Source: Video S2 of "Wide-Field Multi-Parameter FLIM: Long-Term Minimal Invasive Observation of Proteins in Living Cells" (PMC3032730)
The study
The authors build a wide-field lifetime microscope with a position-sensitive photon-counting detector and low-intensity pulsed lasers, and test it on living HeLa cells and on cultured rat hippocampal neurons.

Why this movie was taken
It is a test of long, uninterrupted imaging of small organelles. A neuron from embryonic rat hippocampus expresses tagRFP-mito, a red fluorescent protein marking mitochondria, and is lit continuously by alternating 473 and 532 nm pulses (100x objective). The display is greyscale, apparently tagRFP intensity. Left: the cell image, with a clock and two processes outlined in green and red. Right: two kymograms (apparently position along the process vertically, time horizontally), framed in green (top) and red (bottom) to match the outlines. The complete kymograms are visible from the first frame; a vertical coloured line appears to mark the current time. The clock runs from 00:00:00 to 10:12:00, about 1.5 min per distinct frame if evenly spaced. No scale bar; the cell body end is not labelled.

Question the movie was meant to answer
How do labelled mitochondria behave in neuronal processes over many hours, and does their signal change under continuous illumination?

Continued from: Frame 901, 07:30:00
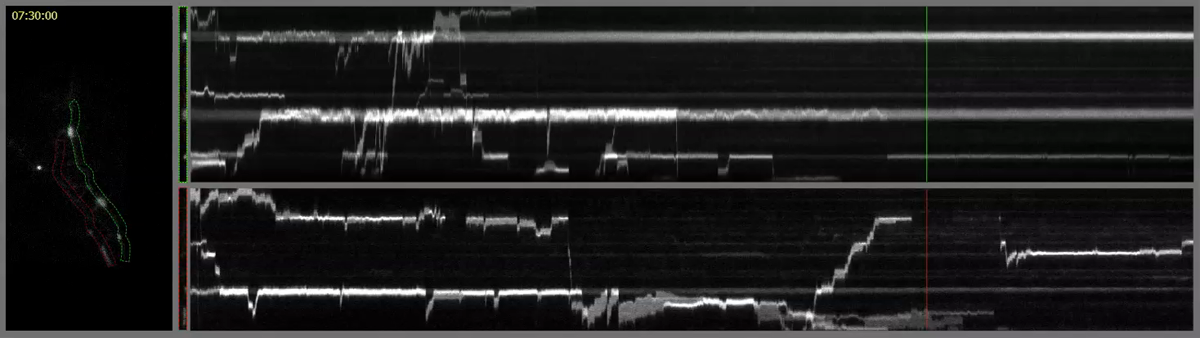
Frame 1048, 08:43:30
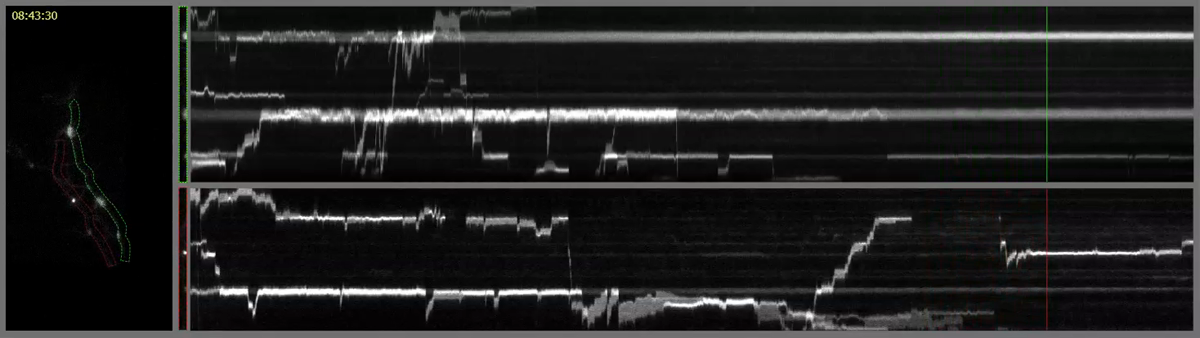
The second process takes back a mitochondrion from its side branch, so the earlier exit was a detour rather than a final departure. The bright mitochondrion in the branch steps to the mouth of the branch at about 7:46 and waits there until about 8:13:30. At about 8:15 a bright track starts at the old upper stop and runs toward the lower end, pauses for about 3 min where the middle mitochondrion first sat, overshoots, recoils in small steps and parks by about 8:33. The branch spot is gone by 8:16:30, so this is almost certainly the same organelle. A faint neurite leaving the bend accounts for the shared exit and re-entry, with motors reversing before a local hold wins.

Near the lower end, the last clear dim track ends around 8:11, probably by departure beyond the segment. Its loss precedes the re-entry, so the two need not be linked.

The first process stays parked at all three sites; only the lower mitochondrion flickers briefly near 8:42 without leaving. The returned mitochondrion of the second is also still bright, so transport machinery remains active after more than eight hours of illumination.

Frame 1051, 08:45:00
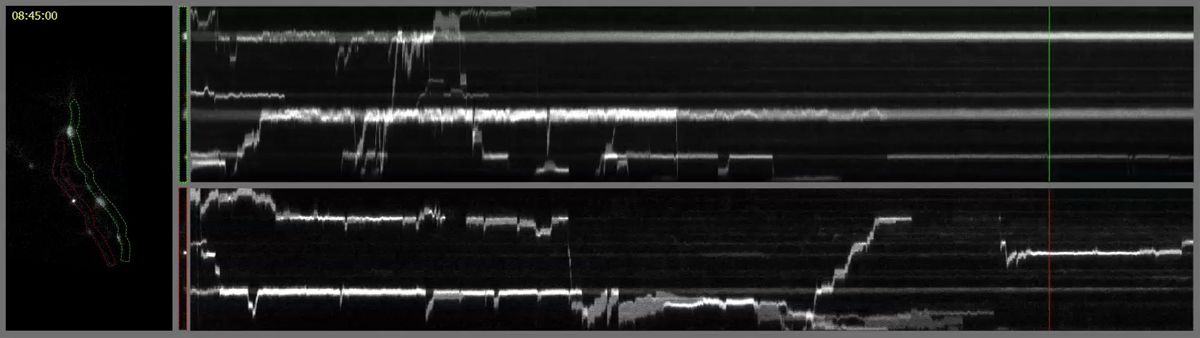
Both processes remain parked, with no clear mitochondrial displacement over this 1.5 min. In the second process, the returned mitochondrion stays compact and bright. Its kymogram track has gone from stepped recoil before about 8:30 to a thin, level line, so it now seems firmly held, with little of the jitter once seen at the first process's capture site. An anchor, or motors that have disengaged, would both fit.

Its stop lies close to where the middle mitochondrion sat in the first 20 minutes, and near a brief step in the climb before 7:00. This may therefore be another reused docking place, though a match in position alone could be chance. The faint level line at the old lower stop also continues without a bright occupant, consistent with a separate stationary signal there.

The first process holds its three sites, with no abrupt fading of the reporter.

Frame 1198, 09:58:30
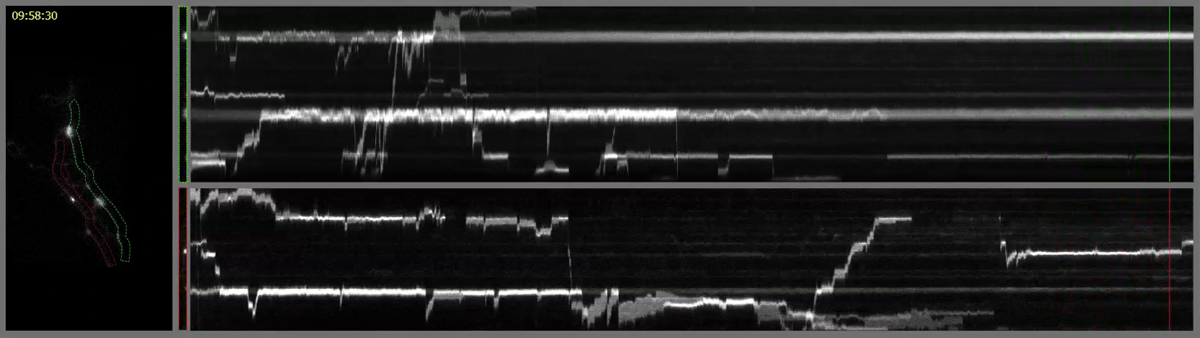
Local holds still dominate both processes, but the lower stop in the first process shows that motors can briefly break one and the mitochondrion then returns. The mitochondrion parked there since about 7:06 holds level through this interval until about 9:33, when its kymogram track is interrupted twice, each for about a minute, and faint streaks run toward the lower end. The track then resumes at the same position. Two short excursions, each pulled back, fit best, and resemble the slip and return near 5:23, though by a different occupant. Around 9:58 the track shifts very slightly toward the lower end, perhaps as the hold loosens. This supports docking at the place itself, but the anchor is unidentified.

The uppermost resident and the broad capture-site signal stay put. In the second process, the returned mitochondrion remains at its stop for the whole interval, but from about 9:40 its track broadens and wavers, with a small dip near 9:50. It has probably lengthened or tilted as motors or shifting microtubules tug on it while it remains tethered, though a small focus change could contribute. All remain visible without abrupt fading, and the excursions suggest that transport still works after nearly ten hours of illumination.

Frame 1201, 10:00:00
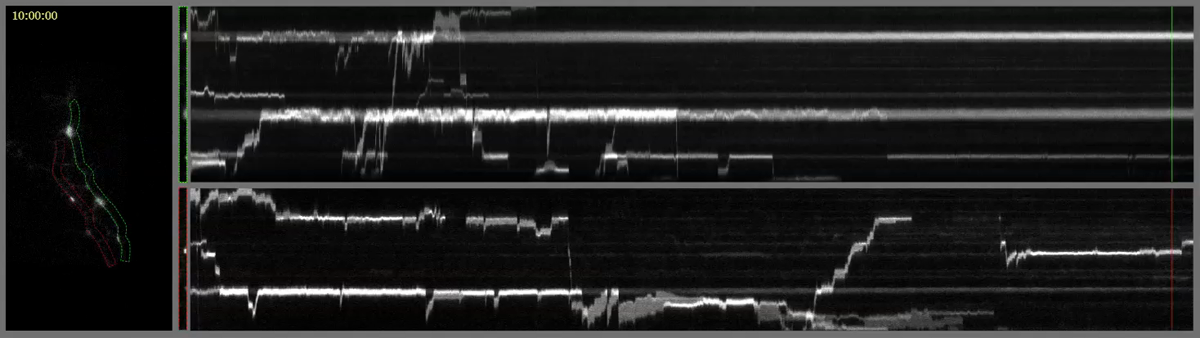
Both processes stay parked over this 1.5 min, with no clear net travel, but two of the holds look less rigid than before. In the second process, the returned mitochondrion is still at its stop and still slightly elongated, as expected if it remains tethered while motors or microtubules tug on one end.

In the first process, the lower mitochondrion's kymogram track breaks briefly near 9:58, then continues slightly nearer the lower end and dimmer. A small slip and re-docking fits. The dimming is not loss of reporter: the organelle's summed signal in the cell image is unchanged, so it has mainly changed shape and moved partly off the outlined line, toward which the whole neuron has slowly drifted sideways. The uppermost resident and capture-site signal stay steady.

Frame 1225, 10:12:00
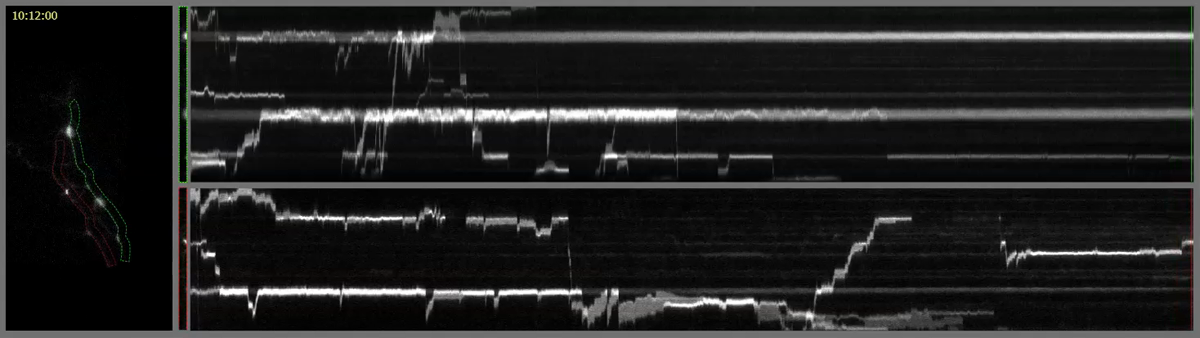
The second process ends with renewed transport. Its returned mitochondrion, parked for about an hour and a half, breaks its hold near 10:06 and makes one short, abrupt step toward the upper end. It then stays there, bright and compact, through 10:12. A brief burst of net motor pull followed by re-docking fits best, and the preceding wavering may have been a loosening tether. Its new stop is where it paused on re-entry near 8:16, and both stops lie close to the resting positions of the middle mitochondrion in the opening minutes. That suggests reused docking places, although chance cannot be excluded.

In the first process, the lower mitochondrion stays slightly displaced, so its slip near 9:58 lasted rather than rebounding, but its total signal has not fallen.

After ten hours, the population remains mostly parked with rare, fast moves. The two mitochondria parked over the last hours kept their summed signal within about 10% between 9:00 and 10:00, while the uppermost stationary signal has brightened more than threefold since the start. General bleaching is therefore not seen, though the display is uncalibrated and new reporter could offset slow losses. Continued motility shows that illumination did not abolish transport, but not that the neuron was unharmed.

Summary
Neuronal mitochondria alternate between long parking and brief, fast runs. Known work attributes this to kinesin and dynein pulling against anchors on microtubules; none of these is labelled here.

In the first process, a mitochondrion entered near 0:27 and settled at the capture site by 0:43. It left and the site refilled between 1:40 and 1:46; until 3:40, others shuttled among a few stops, overlapping and separating. The capture site lost a bright mitochondrion near 4:57 and probably a smaller, jittering one near 7:06, leaving a dim stationary signal. A mitochondrion occupied the lower stop from 7:06, with brief excursions.

In the second process, one mitochondrion probably split off the upper one at 0:06 and joined the lower. The upper visited a side branch at 2:36–2:49, then ran to the lower at about 3:51, unsettling both. A newcomer entered at 6:15; one body climbed from 6:20 to 7:00, sat in the side branch from 7:22, re-entered at 8:15, parked by 8:33 and stepped once near 10:06. Fusion and fission remained indistinguishable from overlap and separation throughout.

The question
The movie answers the behaviour part clearly: mitochondria mostly park, sometimes for hours, and interrupt this with rapid, reversible moves. The kymograms show it best, supported by 1:45 (capture site vacated), 2:25:30 (traffic), 4:58:30 (departure), 7:30:00 (mitochondrion in the side branch) and 10:12:00 (late step).

The signal changes in both directions. Two late-parked mitochondria kept their summed signal within about 10% from 9:00 to 10:00. The second process's long-parked lower mitochondrion lost about a quarter from 1:00 to 3:48, which may be bleaching or a change of shape. The uppermost stationary signal rose more than threefold, and faint branches brightened. Severe general bleaching is thus excluded, but display values are clipped and uncalibrated, and new reporter could hide slow loss. Without an unilluminated control, light damage is not excluded. Travel direction relative to the cell body stays unknown.

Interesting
1. Successive mitochondria stop at the same places, and several stops lie where fine branches meet the process when late frames are averaged: the uppermost site, the second process's bend and its old lower stop, and the first process's lower stop. Axon branch points concentrate organelles, including small mitochondria, in mouse neurons (PMC8916118). Moderate confidence; some branches may only cross. Test: label membrane, synapses and microtubules, compare stops with randomised tracks, and remove syntaphilin if these are axons.

2. The first process is busy until about 4 h and almost still after 7 h. Loss of mobile organelles, altered activity or light stress could cause this; the known maturation decline in motility was measured over days (PMC5400476). The decline is clear here, its cause unknown; the second process still moves late. Test: vary light dose and measure calcium and membrane potential.

3. The uppermost stationary signal brightens gradually through the whole film, already by half at 1:30, so the traffic of 2:00–2:50 does not explain it. Reporter accumulating at a branch point, a resident coming into focus, or autofluorescence would fit. Low confidence; the signal also narrows, as focus would predict. Test: compare its lifetime with moving mitochondria and image in depth.

